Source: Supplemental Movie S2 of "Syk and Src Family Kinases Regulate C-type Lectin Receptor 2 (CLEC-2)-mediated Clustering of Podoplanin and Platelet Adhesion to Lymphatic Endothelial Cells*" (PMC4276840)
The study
The authors examine how mouse platelets interact, through the receptor CLEC-2, with its ligand Podoplanin, and test the part played by Src family and Syk tyrosine kinases. As a model of a cell membrane they use glass-supported planar lipid bilayers in which recombinant mouse Podoplanin (mPDPN-Fc) is tethered but can move sideways.

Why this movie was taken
It is a genetic test of Syk, alongside experiments with a Syk inhibitor. Left: control mouse platelet (SykR41A fl/fl, expressing wild-type Syk). Right: platelet expressing SykR41A (PF4-Cre SykR41A fl/fl), whose Syk SH2 domain cannot bind phosphorylated tyrosine. Top row: DIC, showing the platelet. Bottom row: Dylight 594-labelled mPDPN-Fc in the bilayer (grey; brighter means more Podoplanin), imaged by TIRF at the contact surface. Live at 37 °C. The printed clock runs from 0 to 1350 s, about 5 s per frame; in the matching figure, time is relative to first detected contact. Scale bar probably 2 µm (taken from that figure).

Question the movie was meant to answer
How does the distribution of Podoplanin beneath a platelet change over time, and does it differ between control and SykR41A platelets?

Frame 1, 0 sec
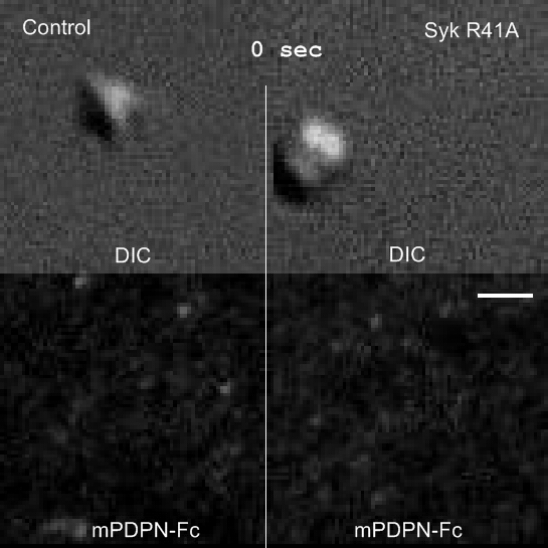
Each platelet is about to use its own CLEC-2 to read Podoplanin as if on another cell's surface. CLEC-2 carries a single YxxL motif (a hemITAM) in its tail. In other work, ligand-engaged CLEC-2 is phosphorylated there, and Syk docks through its paired SH2 domains, probably bridging two receptors, then becomes active and signals through PLCγ2 to drive spreading and secretion. Src family kinases support this pathway, though how they and Syk share the first phosphorylation is debated. Because mPDPN-Fc can slide in the bilayer, receptors that bind it can trap it and draw it together, so the Podoplanin signal reports indirectly where CLEC-2 is engaged. The R41A platelet asks whether that gathering needs Syk to dock on phosphotyrosine, or whether binding and diffusion are enough.

At clock zero both platelets are compact, about 2–3 µm across in DIC, with no spread lamella. Podoplanin is still sparse and dispersed: the few weak spots lie across the bilayer, and those near the platelets' positions are no brighter than those elsewhere. Neither platelet has therefore collected detectable ligand, consistent with contact only beginning. The two genotypes start from a similar state, although the platelets differ somewhat in apparent size and orientation.

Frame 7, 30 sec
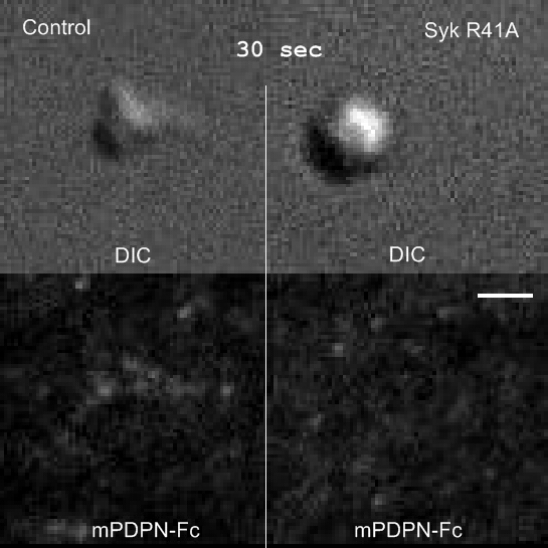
The control platelet has begun to engage the bilayer: its CLEC-2 is probably capturing mobile Podoplanin into small clusters. Over about 20 s, faint mPDPN-Fc spots build into a broken band beneath the cell and persist. By 30 s the band also follows a thin process the platelet has extended to one side. The cell body loses DIC contrast as this happens, consistent with flattening and early spreading. The process suggests actin remodelling, though actin is not labelled. Several small clusters, rather than one patch, suggest that contact starts at scattered points.

The R41A platelet stays rounded and wanders back and forth by a few micrometres, as expected for a cell jostled by thermal motion or flow and not yet firmly held. No Podoplanin gathers beneath it. This cannot yet be blamed on Syk: without stable contact, its CLEC-2 may simply not have bound enough ligand, so the two cells are not at equivalent stages of adhesion.

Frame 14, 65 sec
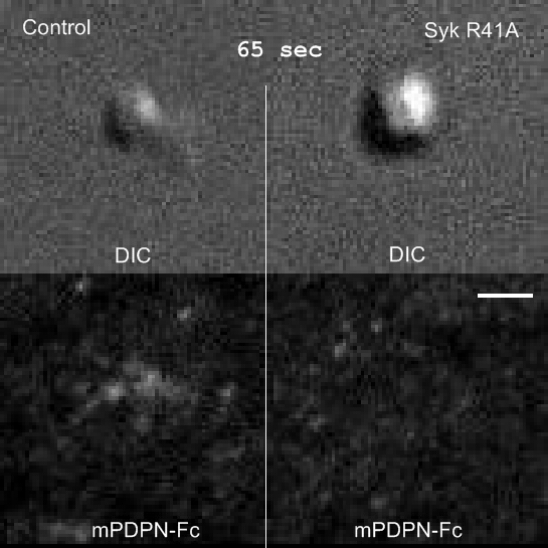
The control platelet's CLEC-2 goes on trapping Podoplanin, and the scattered contacts are consolidating. Over these 35 s the mPDPN-Fc clusters beneath the cell body gradually brighten and partly merge into two denser patches with short arms. Free ligand is probably diffusing in and being held by receptors, helped by the two-armed Fc fusion; inward transport by actin could contribute, but the frames cannot separate the two. Isolated spots away from the cell stay put and barely change, so the gain is local to the contact.

The platelet's thin process swings to a new angle after about 50 s, while the Podoplanin remains concentrated under the body. The process is therefore not firmly anchored along its length, and the outermost spot, which stays behind, may be bilayer background rather than captured ligand.

The R41A platelet remains round and still shifts by up to about 3 µm within 10 s, with no Podoplanin accumulating beneath it. It has yet to attach stably, so its Syk defect remains untested here.

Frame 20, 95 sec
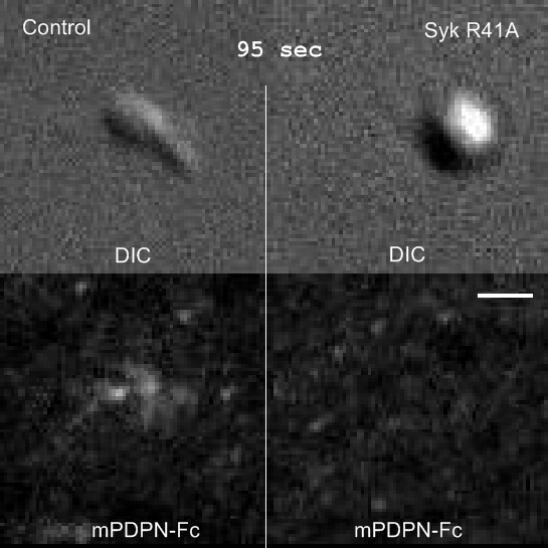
The control platelet is briefly filling out its thin process, probably by pushing actin-rich membrane and cytoplasm into it as CLEC-2 engages more ligand. From about 80 s the process thickens, and by 95 s body and process form one flattened, elongated cell about 4 µm long. Unlike its earlier swing, the process keeps nearly the same direction meanwhile, but only its base shows ligand, so its tip may not be attached. Fainter, diffuse Podoplanin appears along that base by 95 s, suggesting new receptor–ligand contacts there, while the two original patches persist under the body. Contact is therefore growing outward more than condensing inward. This fits active Syk signalling driving spreading, though the frames do not show Syk activity.

The R41A platelet remains rounded and mobile. It shifts by about 2.5 µm within 5 s at first, slows, then jumps again between 90 and 95 s, so the slowing was not capture. With no Podoplanin gathering beneath it, it still says nothing about clustering without Syk docking.

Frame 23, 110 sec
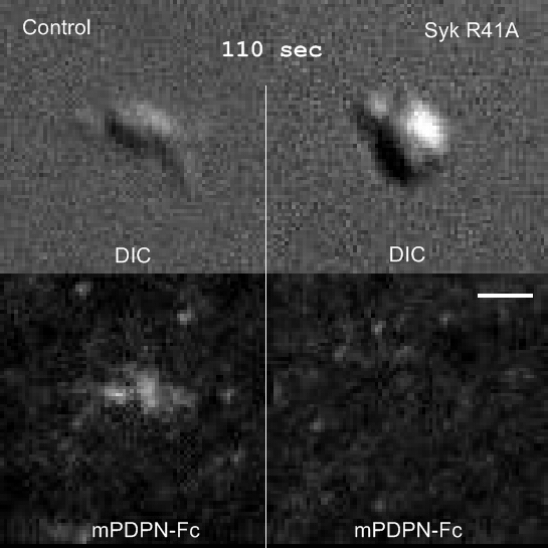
The control platelet's CLEC-2 is joining separate contacts into one larger zone. By 100 s, Podoplanin near the base of the process has gathered into a brighter arm connected to the patches under the body, and this irregular band persists to 110 s, suggesting that captured ligand is being retained. The cell edge is still exploring: the process appears to split into two faint branches at 100–105 s, then shows one curved branch at 110 s, with a faint projection at the opposite end. This probably reflects actin-driven extension and withdrawal, with only the base of the process held.

The R41A platelet moves less than 1 µm per 5 s until 105 s, then shifts about 1.5 µm and shows a small knob at one end. That may be an early protrusion, but a tilted cell could look similar. With no Podoplanin gathering beneath it, firm CLEC-2 engagement remains undetected.

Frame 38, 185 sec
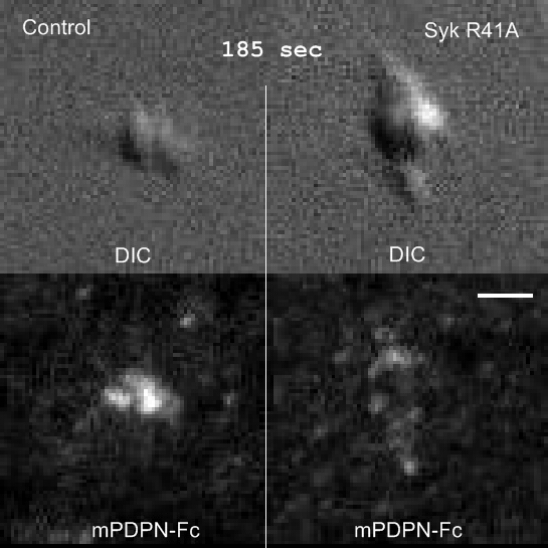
The R41A platelet has now attached and is capturing Podoplanin, so its Syk defect is finally being tested. It first extends a process from one end, reaching about 2 µm by 135 s, which suggests the knob at 110 s was an early protrusion. By 145–150 s a second process emerges opposite, and the cell stops wandering. Podoplanin rises above background near the first process at about 120–125 s, then near the second from about 155 s, and by 185 s weak separate clusters line the cell's long axis. Capture thus begins while the body is still shifting and precedes firm arrest by about 25 s. Early protrusion and ligand capture appear not to require Syk docking on phosphotyrosine. Src family kinases or another receptor could drive the processes, while binding alone may trap ligand.

The control platelet loses its process between 135 and 150 s and becomes a thin, low-contrast disc, probably by lamellar spreading. Its Podoplanin condenses into a brighter, compact patch with two dense foci, so inward gathering now outweighs outward growth. The R41A clusters are younger by roughly 100 s, so their dispersion may reflect delay rather than a clustering defect.

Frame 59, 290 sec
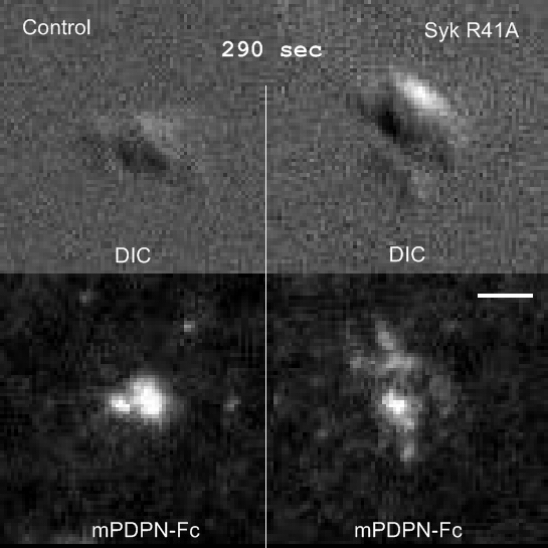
The R41A platelet's CLEC-2 is now drawing Podoplanin into a dense focus, so local clustering does not appear to need Syk docking on phosphotyrosine. Weak spots beneath the cell's middle join into a rod between about 200 and 240 s, then condense into a bright focus under the body by 270 s. Binding and diffusion could do this alone, though Src-family-driven actin may help pull receptors together. This supports my suggestion that its earlier dispersion was partly delay.

Gathering is still less complete than in the control. About 165 s after first capture, R41A ligand spans roughly 5 µm, whereas at that age the control's spanned about 3 µm, judged at the same brightness, and already held two dense foci. The R41A platelet's contact has at least as much ligand signal, so the shortfall is in condensing, not capturing. One pair cannot show whether this reflects Syk. The first process loses DIC relief while its Podoplanin remains, so it probably flattened. The body broadens sideways, with faint Podoplanin along the new edge.

The control remains thin but extends processes again near 220–230 and 270 s, so its edge is still exploring while its patch brightens and its foci begin to fuse.

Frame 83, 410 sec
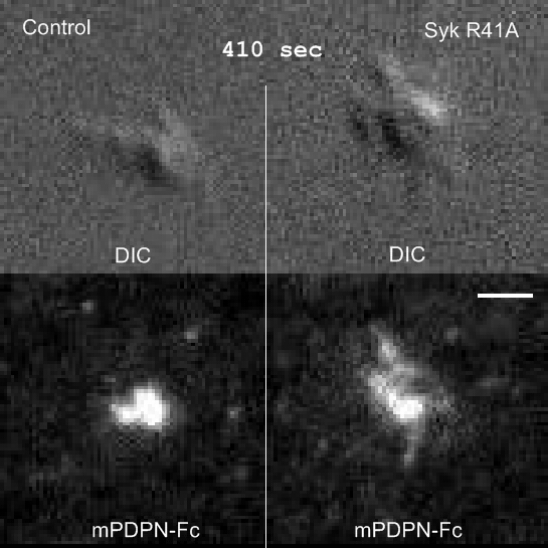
The R41A platelet's CLEC-2 keeps gathering Podoplanin, now linking its separate clusters into a network around the central focus. The focus brightens and widens, and from about 350 s a band of Podoplanin connects it to the clusters near the first process. A side cluster ends up roughly 0.5–1 µm closer to the focus. Inward actin pulling could do this, but so could new capture along the gap. The body loses DIC relief and lengthens into low ridges, so it is probably flattening and still remodelling without Syk docking.

The ligand still spans about 5 µm, with arms toward both ends. At this age, about 285 s after first capture, the control's spanned about 3 µm at the same brightness. The R41A ligand covers about twice the area, but only about 15% of it is bright core, against about a third in the control at that age. So a later start explains the difference less well: this platelet captures plenty of Podoplanin but condenses it more slowly. Syk docking may help condense clusters centrally, though one pair cannot establish that.

The control's two foci fuse into a brighter patch of almost unchanged size, while its thin edge keeps shifting: ligand is being retained and concentrated, and contact is not expanding.

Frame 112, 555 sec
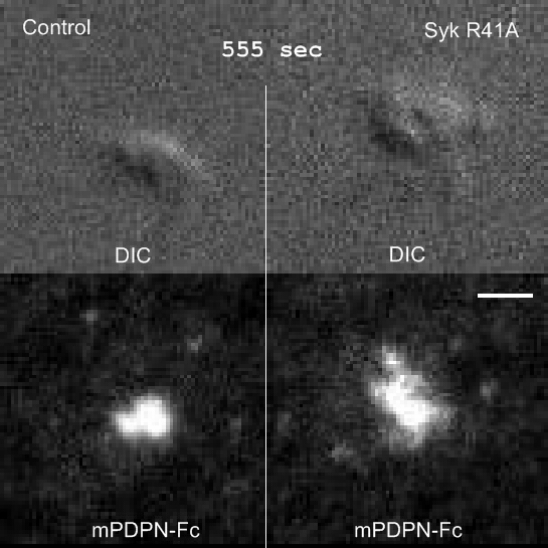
The R41A platelet is now consolidating its Podoplanin, so central condensation without Syk docking seems slower rather than blocked. The arm toward the second process shortens and fades between 410 and about 505 s, while the gaps around the central focus fill. Ligand span falls from roughly 5 to about 4 µm and the bright core grows from about 15% to a third of the patch, while the area covered hardly changes, leaving one broad, bright patch with a short arm toward the first process. Actin-driven retraction could carry receptor–ligand clusters inward, but release at the ends with fresh capture centrally would look similar. About 430 s after first capture, the patch is still wider and more irregular than the control's at that age, which spanned about 2.7 µm.

The R41A body meanwhile loses its long ridges, extends shifting side projections from about 460 s, and becomes lower and broader, consistent with spreading while its ligand condenses.

The control loses one faint process by about 505 s but extends another from about 515 s, which bends and swings and is still out at 555 s. Its patch keeps its shape through this, suggesting stable retention apart from edge activity; display saturation could hide further enrichment.

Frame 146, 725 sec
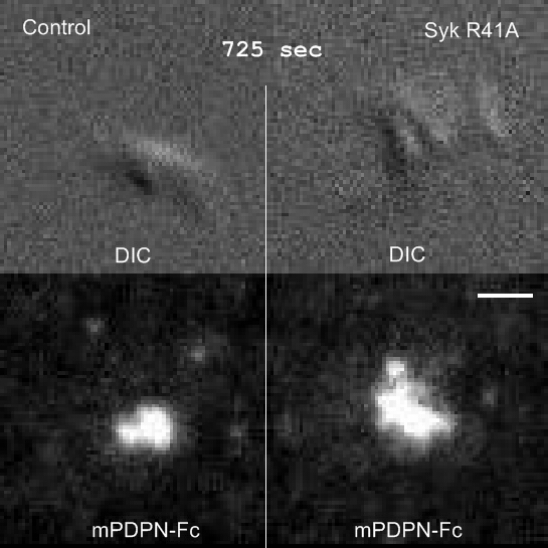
The R41A platelet is now gathering in outlying Podoplanin, so some inward movement of captured ligand probably survives without Syk docking. A faint cluster beside the patch at 555 s appears about 1 µm nearer by 585 s, joined to it by a weak arm, and has gone by 610 s as that side of the patch fills. This stepwise approach, at about 2 µm per minute, would suit actin retraction or flow, but one faint cluster cannot exclude lateral diffusion followed by capture, or a second cluster replacing the first.

The gaps within the patch then fill and it brightens, but from about 640 s its overall extent barely changes. By 725 s the bright core takes up nearly the same share of the patch as in the control, about 40%, so packing has almost caught up. The arm toward the first process persists as a small knob, and the patch remains about twice the control's area and more irregular. Ridges in the R41A body keep shifting, and by 725 s a separate ridge lies about 3 µm from the patch, probably a lamellar edge or fold, without comparable Podoplanin beneath it.

The control withdraws its latest process by about 575 s and its body relief fluctuates, while its compact Podoplanin patch is stable; its slight displacement matches that of background spots, indicating drift.

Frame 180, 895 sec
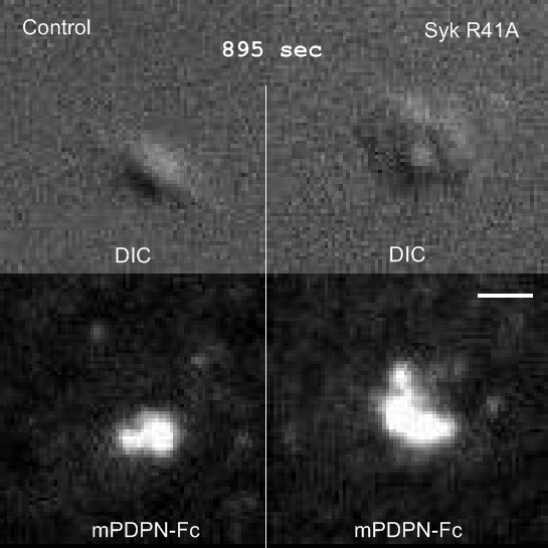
Both platelets are now mostly holding captured Podoplanin. Without Syk docking on phosphotyrosine, the R41A platelet still sustains a dense, lasting patch, which becomes smoother as its notches fill and the neck to the knob thickens. Its span hardly changes, and the knob stays about as far out. This looks more like local rearrangement than further inward transport, though saturation hides changes in the patch core. About 770 s after first capture, its patch still spans just under 4 µm and covers about twice the area of the control's, which spanned about 2.7 µm at that age. The bright core now makes up the same share of each patch, about 40%, so what persists is a larger, less regular footprint, not looser packing. A later start explains that poorly; more captured ligand or a larger contact could.

The R41A cell body keeps remodelling above this stable contact. Its separate ridge fades by about 780 s, the remaining ridges lose relief after about 845 s, and a broad, low body with a small central rise remains, probably from further flattening.

The control body narrows from a broad arc to a spindle, perhaps by edge withdrawal or thinning, while its patch stays unchanged apart from drift.

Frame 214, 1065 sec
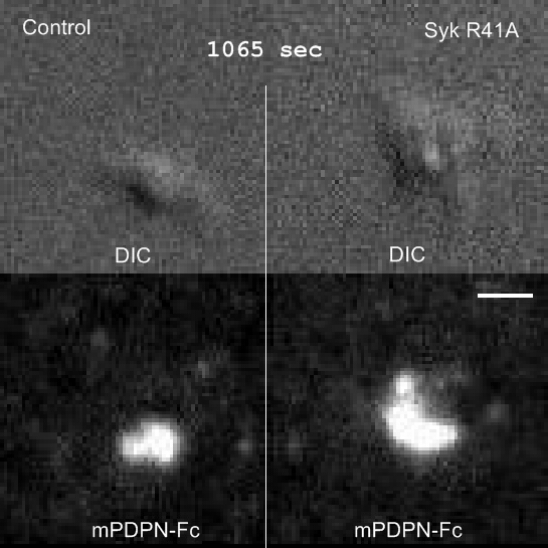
Both platelets have reached a plateau in ligand gathering, while their cell bodies keep remodelling. The control's Podoplanin patch, about 2.7 µm long, keeps its two-lobed outline over 170 s and shifts only with the background spots, so that shift is drift. Multivalent CLEC-2–Podoplanin binding probably holds it, although saturation could hide exchange or further enrichment.

The R41A patch is equally persistent, so holding ligand does not seem to need Syk docking. It remains an uneven crescent just under 4 µm across with its knob, covering twice the control's area at similar packing. A faint Podoplanin arc beside the knob persists too, without visibly joining the patch. About 940 s after first capture, the difference in size and outline is thus lasting in this pair, which argues further against simple delay.

Above these contacts, the R41A body keeps a small central rise throughout, drawn out briefly into a ridge near 1035 s, while low ridges shift around it; this may be thicker cytoplasm left over the contact as the edges spread. The control's spindle broadens again from about 950 s, so its earlier narrowing was reversible edge or thickness fluctuation, not lasting withdrawal. Actin turnover could drive both.

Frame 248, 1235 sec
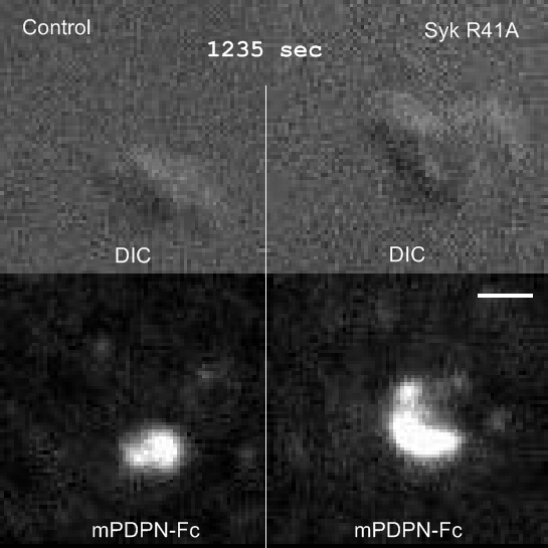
Both platelets hold their captured Podoplanin in place while their bodies go on reshaping, so cell shape and ligand distribution are now largely uncoupled. The control's two-lobed patch and the R41A crescent keep their spans of about 2.6 and just under 4 µm, moving only with background spots. The R41A knob stays equally far out, although its neck looks slightly fuller and its tip less distinct. This suggests local redistribution of ligand, not inward transport. The weak arc beside the knob also persists. Stable retention without Syk docking is therefore reinforced, as is the lasting difference in size and outline within this pair.

The control body loses relief and lengthens after about 1180 s, probably thinning further. The R41A platelet's small central rise is still clear at about 1195 s but dims by 1235 s, as a separate ridge becomes distinct about 3 µm from the patch. That ridge is probably a spread edge or fold, implying that actin-based remodelling continues despite the Syk mutation. No comparable Podoplanin gathers beneath it.

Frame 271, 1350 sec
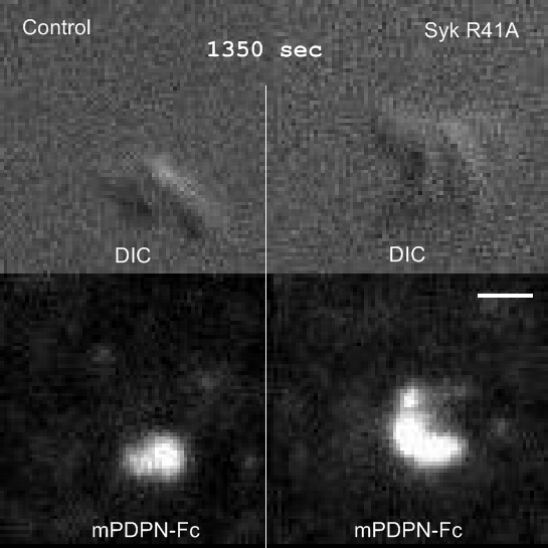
Both platelets end the recording still holding their captured Podoplanin, so the plateau persists while their bodies keep reshaping. The control's patch stays near 2.6 µm and two-lobed, and the R41A crescent near 3.7 µm, both moving essentially with background spots. The control core looks slightly dimmer at the end; focus or bleaching could explain that as well as ligand loss, since its background dims too. The R41A knob is distinct again, so the fuller neck I noted at 1235 s was probably fluctuation, not lasting redistribution.

The control body regains relief by 1255 s, then forms a long, sharp ridge by 1330 s, so its apparent thinning was reversible. The R41A body's separate ridge rounds into a faint loop near 1290 s, then joins a broad, low fan, probably through actin-driven lamellar remodelling.

In this pair, Syk docking appears dispensable for gathering, retaining and eventually packing Podoplanin: the bright core forms about 40% of both patches. The R41A patch is larger, about twice the control's area, and less regular. That may reflect slower central condensation, a larger platelet or contact, or more captured ligand; one pair cannot decide.

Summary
Platelet CLEC-2 binds mobile Podoplanin, so the mPDPN-Fc signal shows where ligand is trapped. In other work, engaged CLEC-2 signals through Src family kinases and Syk, whose paired SH2 domains can crosslink two receptors and support clustering (PMC10082178). At 0 s both platelets were compact with no ligand gathered beneath them. The control captured scattered clusters by about 20–30 s and extended a shifting process. It lost this at 135–150 s, thinned, and condensed its Podoplanin into a compact patch, two foci fusing by 410 s; later processes came and went without moving the patch. The R41A platelet wandered until it captured ligand at about 120–125 s, as it extended processes from opposite ends. Its clusters joined into a network about 5 µm long by 410 s, then drew in to about 4 µm by 555 s. Condensation levelled off by about 350–500 s in the control and 650–800 s in the mutant. Judged at one brightness, the final patches span about 2.6 and 3.7 µm, while both bodies kept remodelling. Binding and diffusion, probably aided by actin, could drive gathering; neither actin nor signalling was imaged here.

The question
Partly answered. Podoplanin changes from dispersed to small clusters, then to one dense, lasting patch beneath each platelet. The path differs. The control condenses quickly (95 and 410 s); the R41A platelet starts later, keeps long arms at 410 s and ends as an uneven crescent with a knob (895 and 1350 s). Matched for time since capture, the R41A ligand is more spread out and slower to form a bright core (about 15% of the patch against a third at roughly 285 s), but by 800 s the core share equals the control's, about 40%. What lasts is a footprint about twice as large, with at least twice the signal if both panels share display scaling. Syk docking may therefore speed central condensation, but does not appear essential for capture, packing or retention, provided Cre recombination was complete. One pair cannot separate genotype from platelet size or variation. In the study's Syk-inhibitor movie, the inhibited platelet's patch was instead much smaller than its control's at first and slowly grew, so the larger R41A footprint should not be read as the general effect of losing Syk function.

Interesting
1. The ligand patch outlasts changes in cell shape. From about 900 s both bodies narrow, broaden or fold while their patches stay put. The receptor–ligand assembly may be cross-linked and largely uncoupled from edge actin. Confidence: high for the observation, low for the cause. Test: FRAP of Podoplanin, monovalent ligand, and late actin depolymerisation with LifeAct imaging.

2. The R41A platelet extends processes and flattens despite its Syk defect. In the inhibitor movie, LifeAct likewise fills thin processes in the inhibited platelet. Src family kinases, another receptor or residual wild-type Syk could drive this. Confidence: moderate. Test: ligand-free bilayers, CLEC-2-deficient platelets, Src inhibition, and checking residual Syk.

3. Early ligand follows the R41A platelet's processes, and the final knob lies on the side of the first. Contact geometry may set the final pattern if inward transport is weak, though one faint cluster did approach the patch by about 1 µm in 30 s. Confidence: low. Test: track single clusters in many platelets of both genotypes, relating early shape to final span and captured ligand.

